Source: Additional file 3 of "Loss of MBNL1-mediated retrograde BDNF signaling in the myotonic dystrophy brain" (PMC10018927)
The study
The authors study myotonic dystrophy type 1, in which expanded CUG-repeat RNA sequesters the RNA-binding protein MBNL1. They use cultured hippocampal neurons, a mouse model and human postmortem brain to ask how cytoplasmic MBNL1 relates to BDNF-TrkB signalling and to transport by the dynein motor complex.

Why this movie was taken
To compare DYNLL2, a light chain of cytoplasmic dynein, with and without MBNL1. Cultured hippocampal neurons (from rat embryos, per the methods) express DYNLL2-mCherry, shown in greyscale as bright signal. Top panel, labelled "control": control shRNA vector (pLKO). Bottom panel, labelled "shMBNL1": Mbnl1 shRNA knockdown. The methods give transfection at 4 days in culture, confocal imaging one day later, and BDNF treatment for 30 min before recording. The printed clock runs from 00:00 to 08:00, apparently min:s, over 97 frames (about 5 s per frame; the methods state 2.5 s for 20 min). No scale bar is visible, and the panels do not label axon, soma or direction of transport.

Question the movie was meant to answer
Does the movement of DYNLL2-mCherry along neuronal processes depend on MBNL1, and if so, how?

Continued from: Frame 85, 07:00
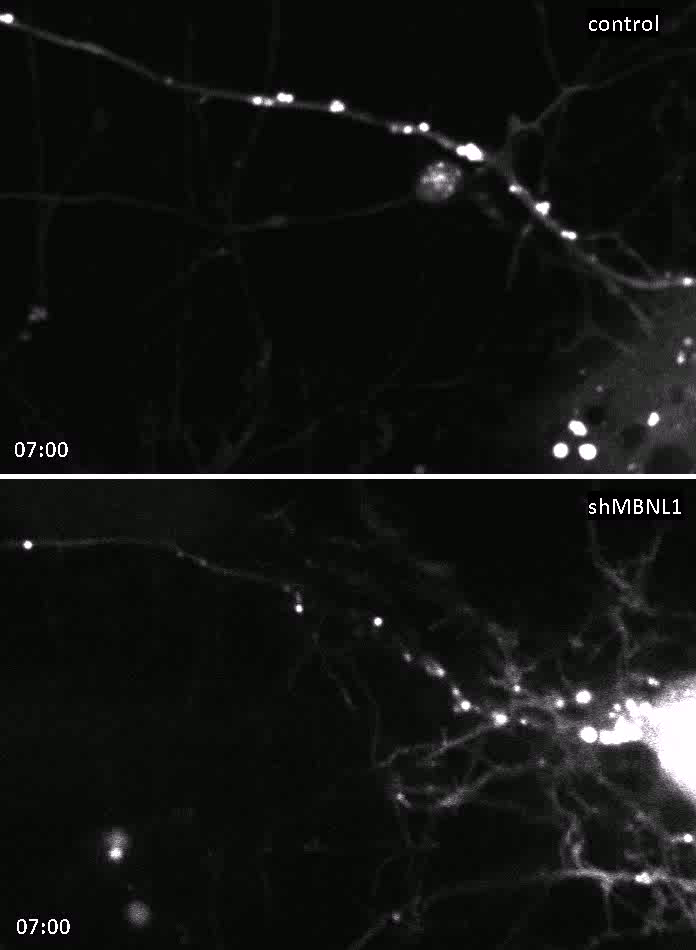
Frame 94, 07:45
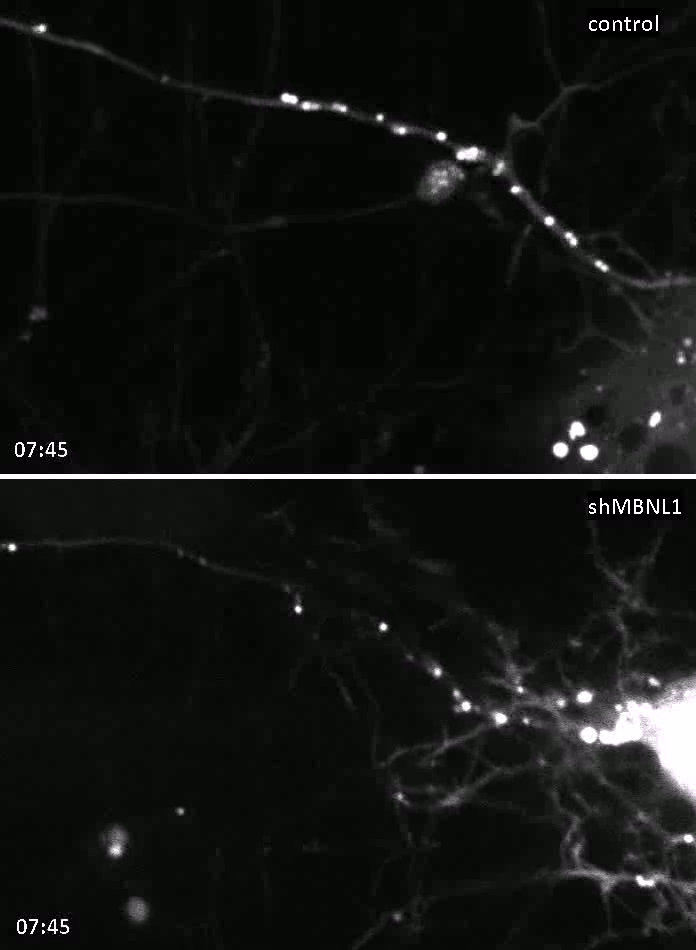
The control neuron breaks up its remaining holding points and sends the DYNLL2 cargo somaward in pieces. The punctum at the soma-side edge has left view by 07:05, and a dim follower runs out after it by about 07:15. Beyond the branch, the middle cluster splits by 07:20, and a piece joins the cargo ahead. The front of that group then makes a longer run by 07:40, while the punctum just past the branch never moves. On the distal stretch, the group gathered where the dim punctum had sat frays and dims from 07:35 as one piece runs ahead. The large stalled punctum behind it is packed from the rear by 07:15, then its group sends puncta forward, and the newest distal arrival takes a long inward step by 07:40. The branch cluster also releases a dim piece into the junction by 07:35. These nearly simultaneous releases could reflect loosening tethers or renewed dynein engagement, leaving the cargo more evenly spaced.

In the knockdown neuron, the most distal punctum jumps outward between 07:10 and 07:15, cancelling its last inward step, then barely moves. Its bright neighbour gains slightly somaward, and most others hold. Motility persists, but inward runs rarely accumulate, consistent with weakened dynein-driven transport or a stronger outward pull.

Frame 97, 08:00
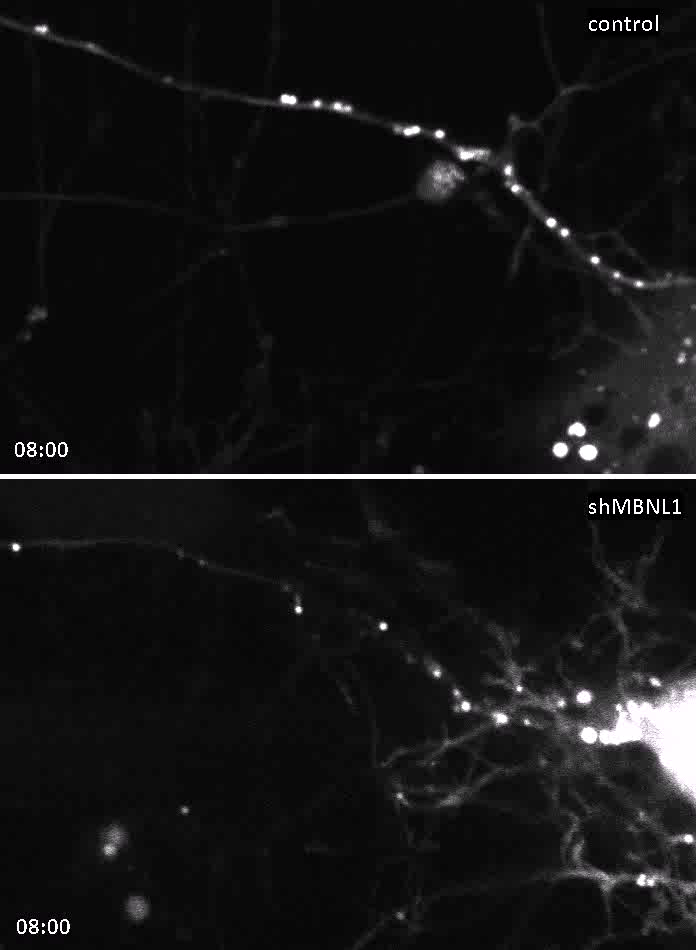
The control neuron ends the recording still carrying DYNLL2 cargo somaward, now as separate puncta. Beyond the branch, the leading pair comes apart by 07:50; its front member slows and then runs ahead by 08:00, while the rear one starts about five seconds later. The next pair splits in opposite directions: one punctum jumps ahead by 07:55, while the other slips slightly outward and stalls. Cargoes sharing one holding point therefore probably have independently engaged motors, some opposing dynein. The piece released into the junction stops behind the fixed punctum past the branch, and another queue forms farther out.

In the knockdown neuron, the most distal punctum's slight somaward shift is no larger than that of a free-lying particle, and the other puncta hold. Across the movie, losing MBNL1 accompanies scarce sustained inward runs, although DYNLL2 still enters neurites and sometimes moves. This fits MBNL1 supporting dynein transport, but one neuron each, with different expression and morphology, cannot establish that or separate weaker dynein engagement from tethering.

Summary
Neurons return cargo along microtubules using motors that compete with one another. In axons, dynein pulls toward the soma and kinesins pull outward. DYNLL2-mCherry marks a dynein light chain that also has other partners, so its puncta are probably motor-bearing organelles but need not be active dynein.

The control neuron moves puncta toward the presumed soma in runs broken by stalls. By 01:00 distal puncta have joined and clusters are shedding pieces forward. By 04:00 cargo is queued before the branch, and fresh puncta enter from the distal process at about 04:20 and 04:50. From 06:05 to 07:45 queued cargo is released piecemeal, including a sustained run at 07:00. Six puncta run out along the process past the soma edge, none of them between about 04:05 and 06:50. Outward drift is rare and slow.

The knockdown neuron keeps most puncta in place. Its most distal punctum shuttles inward and outward, advancing by 04:00 but ending near where it began. Its bright neighbour creeps somaward, mostly after 05:00. One small punctum apparently runs quickly outward at 02:15–02:25.

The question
The movie answers this partly. DYNLL2 puncta in the control neuron repeatedly make net somaward progress (00:15–02:00, 04:20–05:00, 06:50–08:00), whereas most in the knockdown neuron hold position and none makes a comparable inward run along the thin process. The knockdown's most distal punctum is the clearest case: the 00:00, 04:00 and 08:00 frames show inward movement that is later cancelled. Knockdown therefore accompanies fewer sustained inward runs, not a complete block, and DYNLL2 still reaches distal neurites. One neuron per condition, with different expression and morphology and no scale or labelled axon, cannot establish that MBNL1 loss is the cause. The control process is not seen to join its soma, so even its inward direction is inferred. Nor can the movie show whether dynein engagement, kinesin pull or tethering changed, or whether the effect depends on BDNF.

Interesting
1. The control neuron holds DYNLL2 cargo at the branch. Cargo packs before it, and a punctum just beyond stays put while others leave. Yet a small punctum passes a large stalled one at 06:05 on the distal stretch, so stalls there are not simple blockage. Reorganised microtubules or local anchors could create the checkpoint. The stalling is clear, the cause unknown. Imaging microtubules, plus-end comets, actin and DYNLL2 together at many branches would test it.

2. The control clusters stretch and come apart, with some members advancing while others stay or slip outward (03:15–03:45, 07:50–08:00). Their organelles may engage motors independently, though a single organelle could also be dividing. I am fairly sure of the separation, less of its basis. Faster super-resolution imaging with Rab7, LAMP1 and labelled BDNF would distinguish them.

3. The knockdown neuron's distal punctum reverses repeatedly while its neighbour creeps somaward, and one small punctum apparently runs outward, so the defect may be in sustaining inward runs rather than in starting movement. Confidence is low with so few moving puncta. Run lengths and reversals should be measured blind across many neurons, with shRNA-resistant cytoplasmic or nuclear MBNL1 rescue.

